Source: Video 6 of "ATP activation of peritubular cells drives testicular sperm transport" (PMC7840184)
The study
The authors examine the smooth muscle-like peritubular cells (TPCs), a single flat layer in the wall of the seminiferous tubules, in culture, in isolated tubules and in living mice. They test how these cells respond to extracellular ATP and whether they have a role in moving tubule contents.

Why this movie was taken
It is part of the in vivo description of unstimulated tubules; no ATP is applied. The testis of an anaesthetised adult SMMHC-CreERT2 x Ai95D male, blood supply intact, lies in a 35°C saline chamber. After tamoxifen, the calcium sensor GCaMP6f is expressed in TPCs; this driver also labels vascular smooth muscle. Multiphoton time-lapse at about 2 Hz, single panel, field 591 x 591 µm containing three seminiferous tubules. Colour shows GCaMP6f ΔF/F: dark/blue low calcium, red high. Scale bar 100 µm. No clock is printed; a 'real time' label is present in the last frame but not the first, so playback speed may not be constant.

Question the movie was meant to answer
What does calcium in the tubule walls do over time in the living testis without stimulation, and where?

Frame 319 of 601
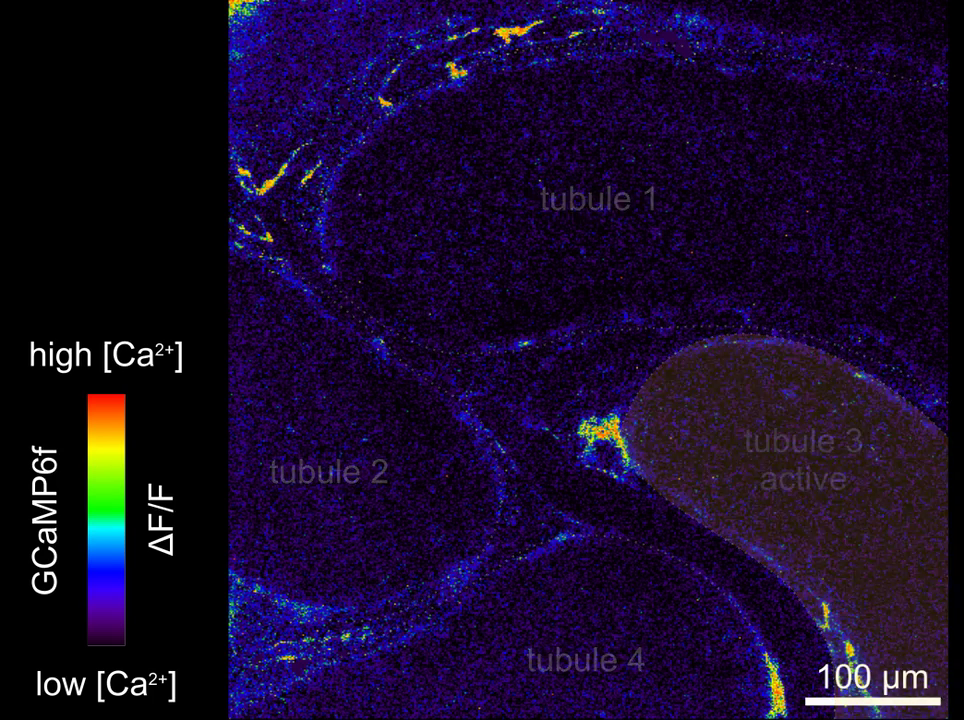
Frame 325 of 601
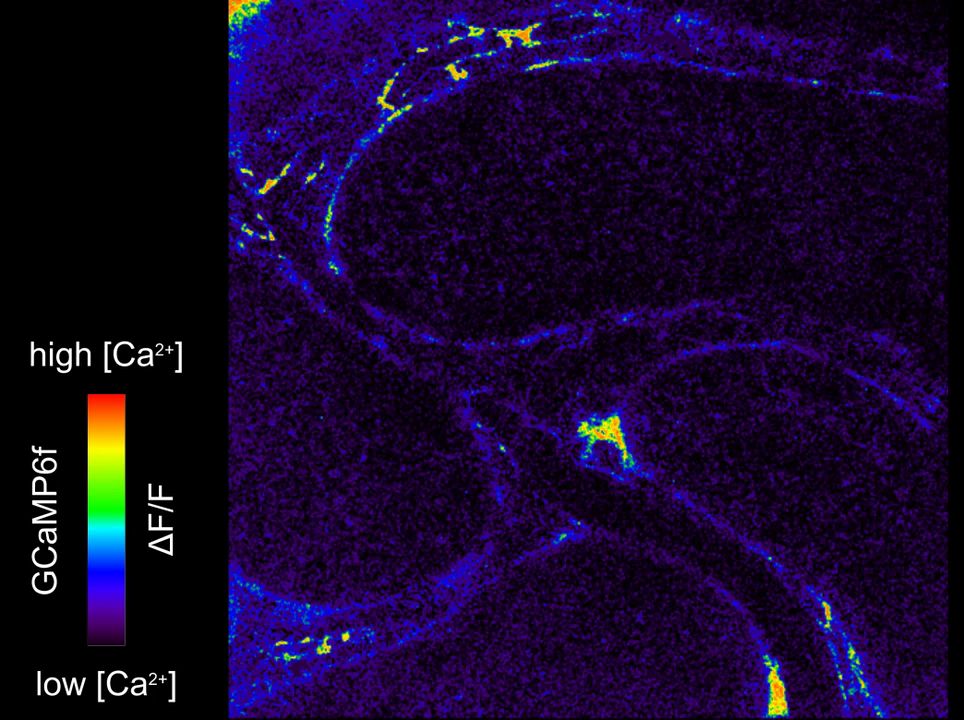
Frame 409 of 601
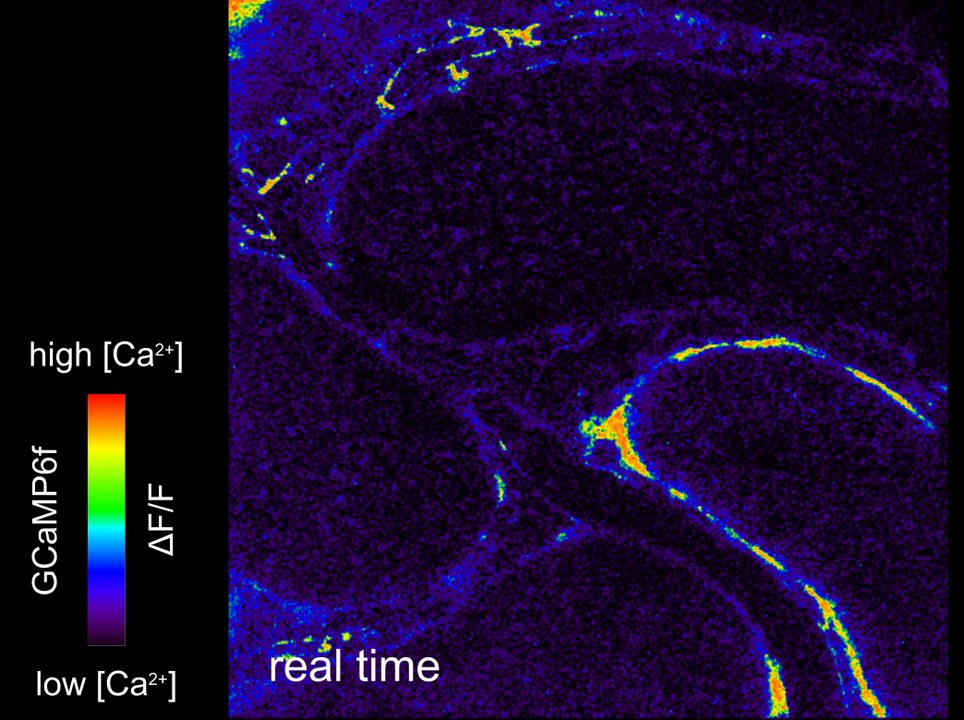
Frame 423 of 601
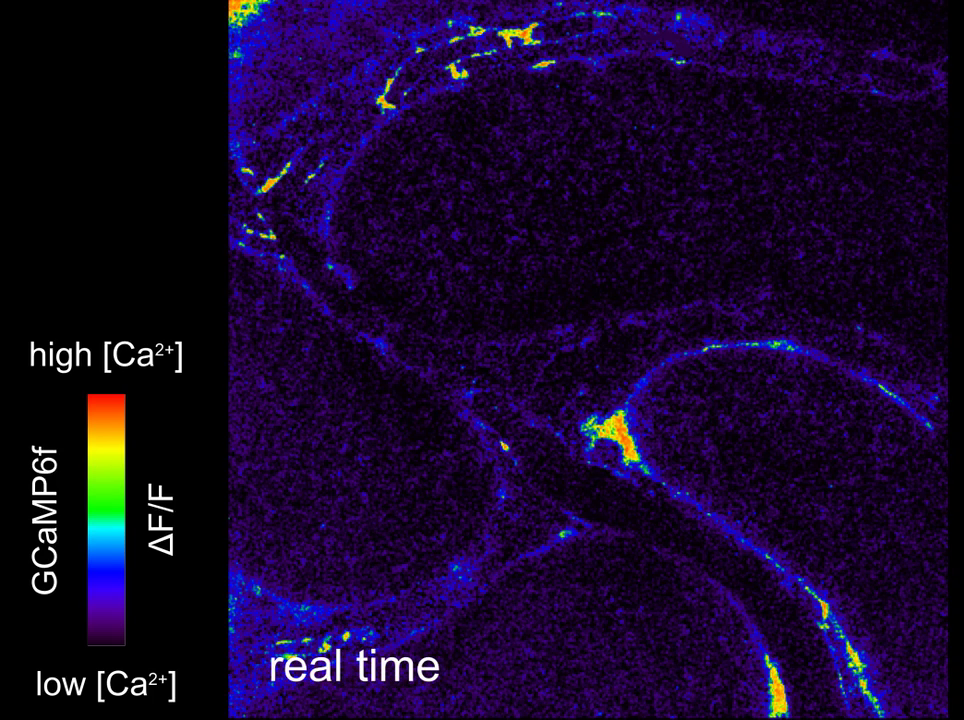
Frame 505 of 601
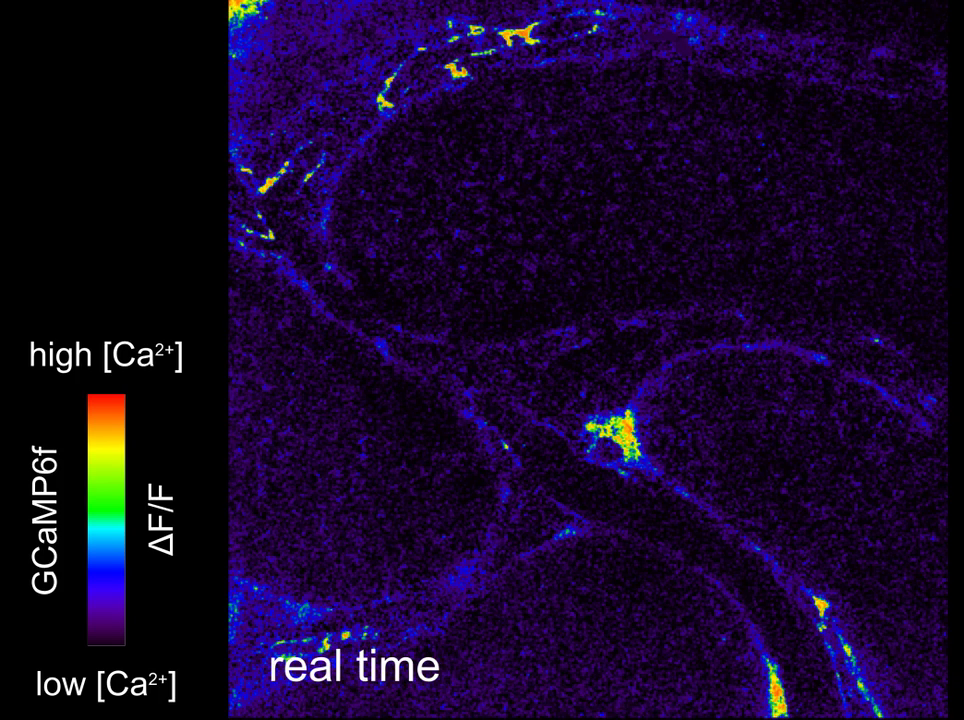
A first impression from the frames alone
Nearly the whole TPC wall of one tubule fires within one ~0.5 s image and loses most of the rise in the next, more like a spike than a slow calcium wave. Seen: the wall is low at 395-408, about 90% of nearly 600 µm is high at 409, and about 70% of the rise is gone at 423. Both cut sides of the tubule take part. Inference: if one visible site started it, spread to the far wall took no more than about 0.5 s, implying at least roughly 600 µm/s from the middle or twice that from one end. Calcium waves carried between cells by diffusing messengers are generally much slower, at tens of µm/s. Electrical coupling with voltage-gated calcium entry, a very fast regenerative wave, or a front arriving from outside the plane therefore fits better than slow ATP or IP3 relay. The fast fall also argues against prolonged store release. Limits are the ~2 Hz sampling, row-by-row scanning and possible frame averaging.

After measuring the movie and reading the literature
Testis tubule wall fires in one half-second image
Once in this clip of a living mouse testis, calcium rose around almost the whole visible wall of one tubule within a single half-second image and mostly fell in the next, as expected if one of the fast calcium waves already described in the paper crossed a small field filmed at two images per second.

What cannot be tested here comes first: the movie holds no order of onset, timestamps, voltage or blockers, so cause and mechanism are open, and there is one whole-wall event in one tubule.

A seminiferous tubule is wrapped by a layer of muscle-like peritubular cells that must contract together to move sperm. The first reader saw the wall of tubule 3 light up almost at once. That is real. New images come every 14 frames, about 2.1 per second if played at 30 fps, so frames 409-422 are one image. In it 12 of 12 wall segments rose, and 91% of a 639 µm path was above baseline, against 1-4% before. The figure ranges from 71 to 96% with threshold. Other walls stayed at or below 11%. Noise is independent between images and the wall is not saturated.

The fall is fast but not clean. One image later 11 of 12 segments were below half, yet only 70% of individual sites were. Two images after that 6 of 12 segments were back at half; the wall was at baseline by 479. A third of the rise therefore lingered, and store release is not excluded.

The speed claim needs narrowing. The two walls are cut sides of one tube, with a visible axis of about 256 µm, and row scanning allows up to about 0.65 s between cap and edge. The bound is about 0.4 mm/s, or 0.16 mm/s if the clip were compressed 2.5-fold. Both exceed a slow relay at tens of µm/s from a visible site, but a front from outside the plane would weaken the bound.

Such speeds are already in the paper: contractile waves of about 0.7 mm/s, Ca2+ waves at comparable speed, and one crossing roughly a millimetre in about 0.6 s. These would cross this field within one image. The Video 6 legend calls the changes coordinated, and Figures 7A and 7B show such activity in tubule 3. Figure 7-supplement 1 shows only the stage.

Electrical coupling is plausible, since arteries carry spike-like Ca2+ waves at 2.6 mm/s through gap junctions and L-type channels, but the authors list coupling and membrane potential as open questions.

Against my reading: the half-duration is 0.59 s, or 1.46 s if compressed, while the paper plots none below about 3 s; I could not convincingly measure a contraction following this event; and the ATP responses in Video 8 were slower, though confounded. Raw timestamped data would settle the timing.

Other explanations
1. Slow IP3/ATP relay at tens of µm/s from one visible site: would need many seconds for 256 µm. Disfavoured if timing is right; about 3%.

2. Front entering from outside the plane, or tubule cut obliquely: not separable; included in the best explanation. It weakens any speed bound, since a front striking the plane broadside could light it almost together.

3. Common trigger reaching the whole tubule at once: other walls stayed <=0.11 active, against a field-wide interstitial trigger; luminal or Sertoli-derived trigger not excluded. About 12%.

4. Compressed display time. For: Figure 7B tubule 3 has a spike with shoulder lasting roughly 5-7 s (coarse), against about 2.3 s here, and Figure 7-supp 2C has no event below ~3 s. Against: 'real time' label and Video 8's similar native rate. About 15%. A 2.5-fold compression would lower the bound to 0.16 mm/s, still above slow relay. This can coexist with the best explanation.

5. Focus or movement artefact: both sides of one tubule brighten while other walls do not; shifts are a few µm. About 1%.

6. Chance coincidence of independent cell flashes: baseline active fraction 0.01-0.04 against 0.91. Negligible.

7. Store release, which the reader argued against from the fast fall: NOT excluded. A third of the rise persisted with a partial second rise, and brief regenerative release can also fall fast (established knowledge).

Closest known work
Nearest: PMC7840184 (opened, the source): same event type, shown and plotted, with waves at comparable or higher speed. Left as new: only the sub-second half-duration of 1 event, shorter than its Figure 7-supp 2C, and the partial second rise about 1.4 s later; neither is secure without timestamps.

PMC13399359 (opened in passages; PLoS Biol 2026): TPC transients in vivo at 2 frames/s 'generally too short-lived for detailed kinetics analysis'; limited to non-synchronous signals outside contractions; Sertoli intracellular waves 20.6 µm/s. Same brief transients; differs because coordinated events were excluded.

PMC6169741 (opened in passages): rat mesenteric artery, spike-like Ca2+ waves at 2.6 mm/s, blocked by nifedipine, propagation blocked by a gap-junction blocker. Similar form; different tissue, drug-facilitated.

PMC4978975 (opened in passages): model and measurement of 'ultrafast' depolarization-driven Ca2+ waves, store-independent speed, in vascular smooth muscle cells. Same proposed mechanism; different cells.

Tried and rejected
Onset order inside the event: impossible, one image. Running average as cause of apparent simultaneity: rejected (lag-1 r 0.07); block averaging or decimation cannot be excluded this way. Threshold sensitivity: the wall fraction at 409 ranges 0.71-0.96. Tissue shift to date the contraction or test the time base: inconclusive. Matching to a particular Figure 7B spike: figure too coarse. Video 8 as a spread test: confounded. Compression as the whole explanation of the short half-duration: 2.5-fold still leaves 1.46 s, below 3 s. Literature searches for TPC electrophysiology, connexins and L-type channels found no direct paper; older physiology may lie outside PMC.

